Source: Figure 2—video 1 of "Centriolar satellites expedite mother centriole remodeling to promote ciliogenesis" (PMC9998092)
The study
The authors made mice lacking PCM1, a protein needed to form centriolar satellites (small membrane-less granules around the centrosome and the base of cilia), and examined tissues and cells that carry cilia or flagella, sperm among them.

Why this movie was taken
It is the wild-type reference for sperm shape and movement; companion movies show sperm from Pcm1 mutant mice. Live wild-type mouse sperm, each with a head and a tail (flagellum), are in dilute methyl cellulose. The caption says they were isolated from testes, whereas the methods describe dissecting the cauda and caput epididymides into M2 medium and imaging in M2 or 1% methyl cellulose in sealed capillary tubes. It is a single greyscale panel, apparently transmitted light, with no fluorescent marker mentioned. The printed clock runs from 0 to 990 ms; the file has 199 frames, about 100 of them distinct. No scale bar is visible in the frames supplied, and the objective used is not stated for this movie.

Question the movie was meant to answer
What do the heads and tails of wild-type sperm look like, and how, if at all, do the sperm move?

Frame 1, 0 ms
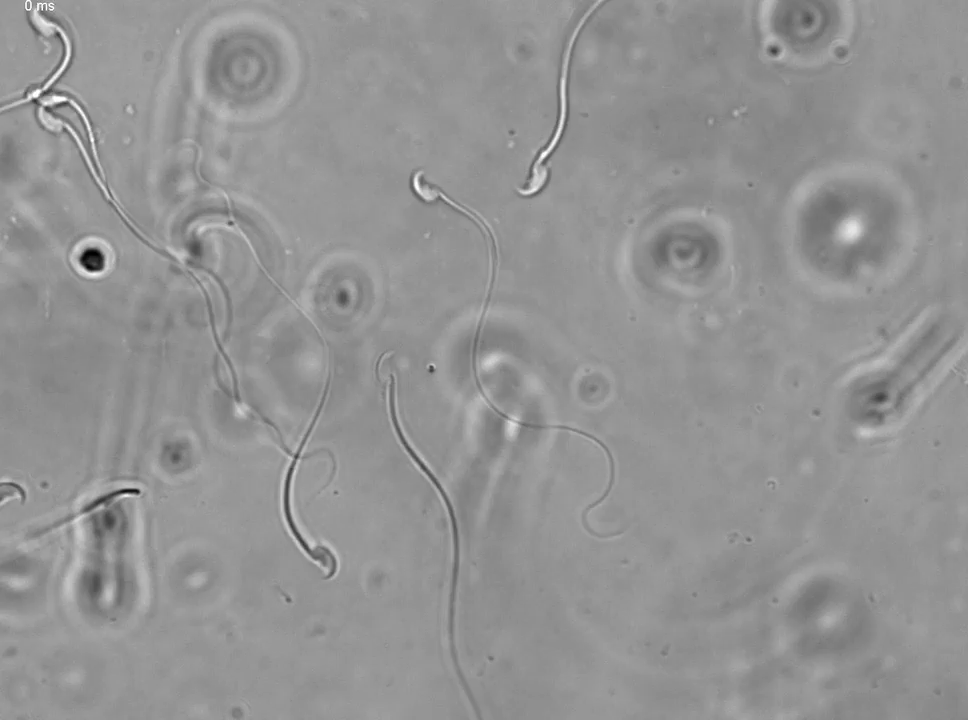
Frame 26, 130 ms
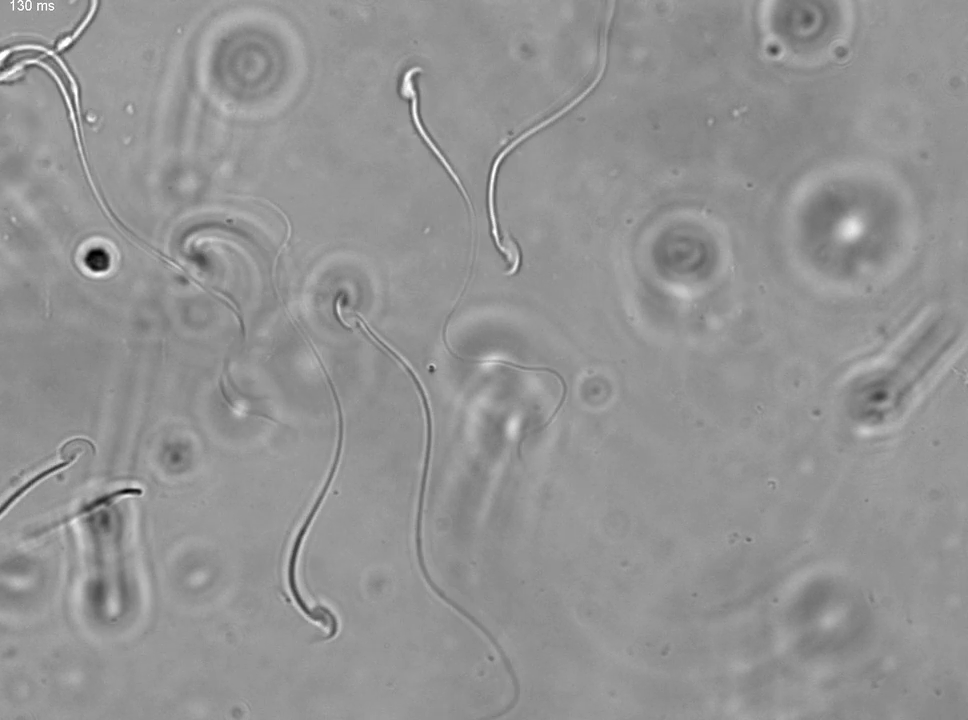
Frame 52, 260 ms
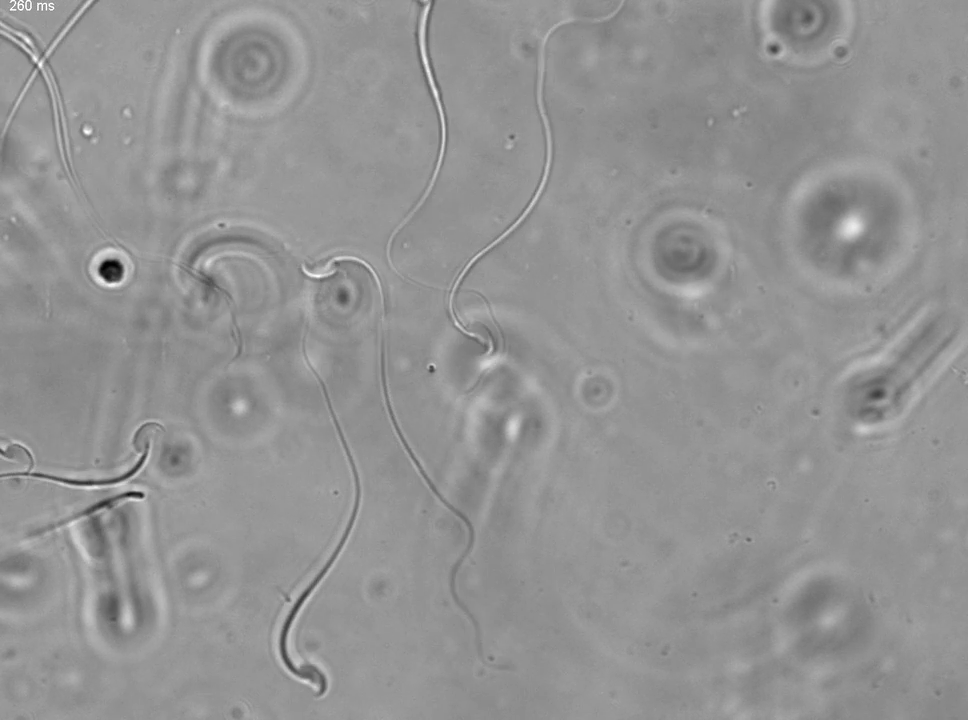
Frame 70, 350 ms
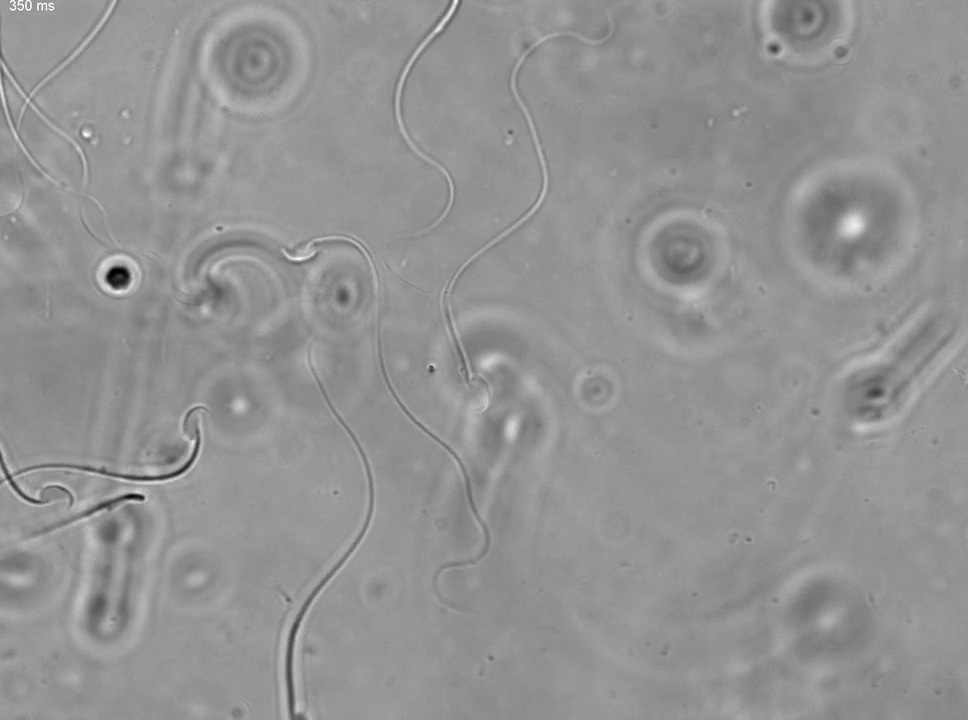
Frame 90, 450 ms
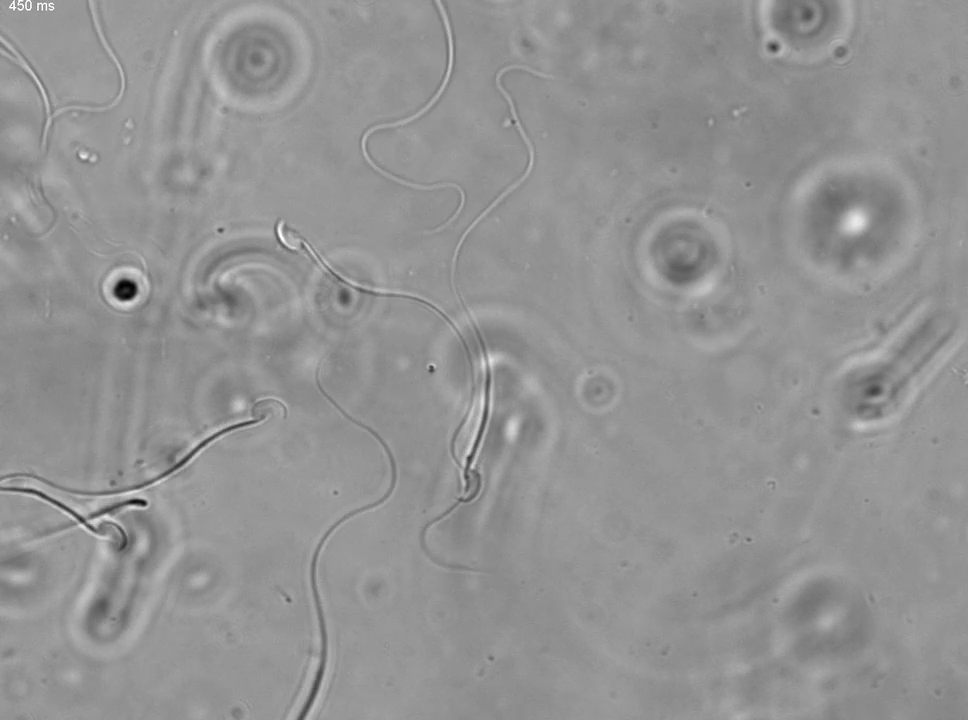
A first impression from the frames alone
All tracked sperm appear to show the same handedness: hook on the cell's right, strong neck curl to its left, turning counterclockwise. Seen: whichever way each cell swims, the hook's concave side seems to lie on its right as displayed, and the strong neck curl carries the head to its left. The upward swimmer turns from up through left to down, and the leading entering cell's path bends upward, both counterclockwise. The other cells' path curvature is weak. The notes record lopsided beats without rolling, but not that the sign is shared. If each cell chose a cheek at random, six matching cells would be uncommon (about 1 in 32). Inference: one cheek may preferentially face the nearby wall, or lopsided dynein activity combined with a chiral head may stabilise one orientation and so give collective chirality. Faint hooks make the call less certain for the upper S-shaped cell and the descender.

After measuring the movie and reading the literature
Eight mouse sperm lie on the same side
In this one-second movie all eight sperm whose hooked head could be read (seven clearly) show the hook on their right as displayed, but only three of six tracked cells clearly turn counterclockwise, and why they share a side is untested.

The decisive test, scoring both walls in several fields, cannot be run: the paper has one wild-type sperm movie, one field, one second. What follows describes eight cells, not mouse sperm in general.

A mouse sperm head is a flat sickle, so a cell lying flat shows its hook on one side. The first reader said six readable cells share one side, curl the neck the other way and turn counterclockwise. The three parts fare differently.

Hook side holds in 8 of 8 readable cells, 7 of them clear. I cut 38 head crops, rotated them at random, mirrored 17 and scored them before opening the key. All 38 decode to hook on the cell's right as displayed, and all 17 mirrored crops scored left. I had seen the cells before, so the blinding is imperfect. Two further heads could not be read. The cells head up, down, left and right, and none flips at sampled times.

The neck asymmetry holds in the four cells that could be traced: the front of the tail swings 40-54 degrees toward the cell's left and 9-21 degrees to its right, at roughly 13-18 Hz. Two cells gave no asymmetry, but there the tracer had left the tail; by eye they curl left.

Shared turning does not hold as stated. Three of six cells turn clearly counterclockwise, by 134, 26 and 20 degrees; one turns 10; two short tracks point the other way without reaching significance. A free bead drifts while in-focus specks stay put. Removing that drift takes the 10-degree cell to -2 and leaves the two negative ones negative.

The link between these traits is known. In mouse sperm that do not roll, the cheek facing the wall sets the sign of the lopsided beat and of the circle, in more than 50 cells without exception (PMC4354980). Viscous media suppress rolling in bull sperm (PMC8387022). Curl and turning therefore add little once cheek is fixed. What remains is that eight of eight share a side: 1 in 128 if independent, 1 in 64 for the clear seven, but chosen after the fact, and some cells may share an origin. I rate a real one-wall bias at 35-40% and chance or shared history slightly higher. Camera parity is unknown, so true right or left cannot be named; wall contact is inferred.

The source text, Figure 2, its supplement and the reporting form do not discuss this, and mutant heads are unreadable. In the open passages read I found no population cheek bias; surface-set handedness is known for sperm-driven egg rotation (PMC5335560).

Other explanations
1. Chance or shared history (about 45%): E and F enter from the same edge, and B sits in a bundle, so cells may not be independent. FOR: small, post hoc sample. AGAINST: 1/64 to 1/128 if independent, and headings are spread.
2. Flow or capillary geometry sets orientation (about 10%): drift is seen (bead 46, 54 px). AGAINST: the same body side is shown by cells swimming up, down, left and right. Not tested directly.
3. Reader misperception or optical shading (under 5%): 17/17 mirrored crops scored the other way; not zero because the one scorer had seen the cells before.
4. Mirrored camera image: would reverse the named side, not its sharing. Untested.
5. Drift as the source of turning: accounts for E (+10 to -2), not for UP, D or F. UP slows beside out-of-focus debris, so attachment or an obstacle may add to its 134 degrees (inference).

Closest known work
NEAREST: PMC4354980 (opened). Same: in mouse sperm the cheek facing the chamber bottom fixes beat asymmetry and path direction, >50 cells. Differs: both cheeks and many rolling cells are described, and the authors decline to quantify relative abundance of swimming behaviours; no population cheek bias in the passages read. What is left as new is only that 8 of 8 cells in one methyl cellulose field share a side.
PMC6023239 (opened): holography; restates that non-rolling mouse sperm circle CW or CCW by cheek; no bias in passages read.
PMC8387022 (opened): bull sperm; viscosity and viscoelasticity suppress rolling and give circling; rare rolls switch CW and CCW. No hook to score.
PMC5335560 (opened): mouse eggs turned mostly CCW by sperm, CW when floated to the upper surface; similar logic of one surface giving a population sign, different system.
PMC11584178 (opened): hook edge toward or away from the uterine wall, not cheek.
PMC8217517 (abstract only): asymmetric head kinking.
Older, non-open work on sperm at surfaces was not reachable and may hold the cheek bias.

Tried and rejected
Tail tracing: a check lost UP and S; a check printed nothing (cause not shown); a check's tracer was biased to straight lines (medians near 0), most likely by score clipping, so its bends are discarded. A check is used for ED, D, E and F only; UP and S failed there too. Head tracking: F jumped to static debris before frame 114 (closure errors 63-70 px) and was cut; D closed poorly around f52-70 (26-32 px) and E around f12-46 (21-22 px), kept by switching between forward and backward tracks. ED (0.25 s) and S (0.16 s) are too short to sign path turning. Mutant movies could not serve as controls because hooks are unreadable.

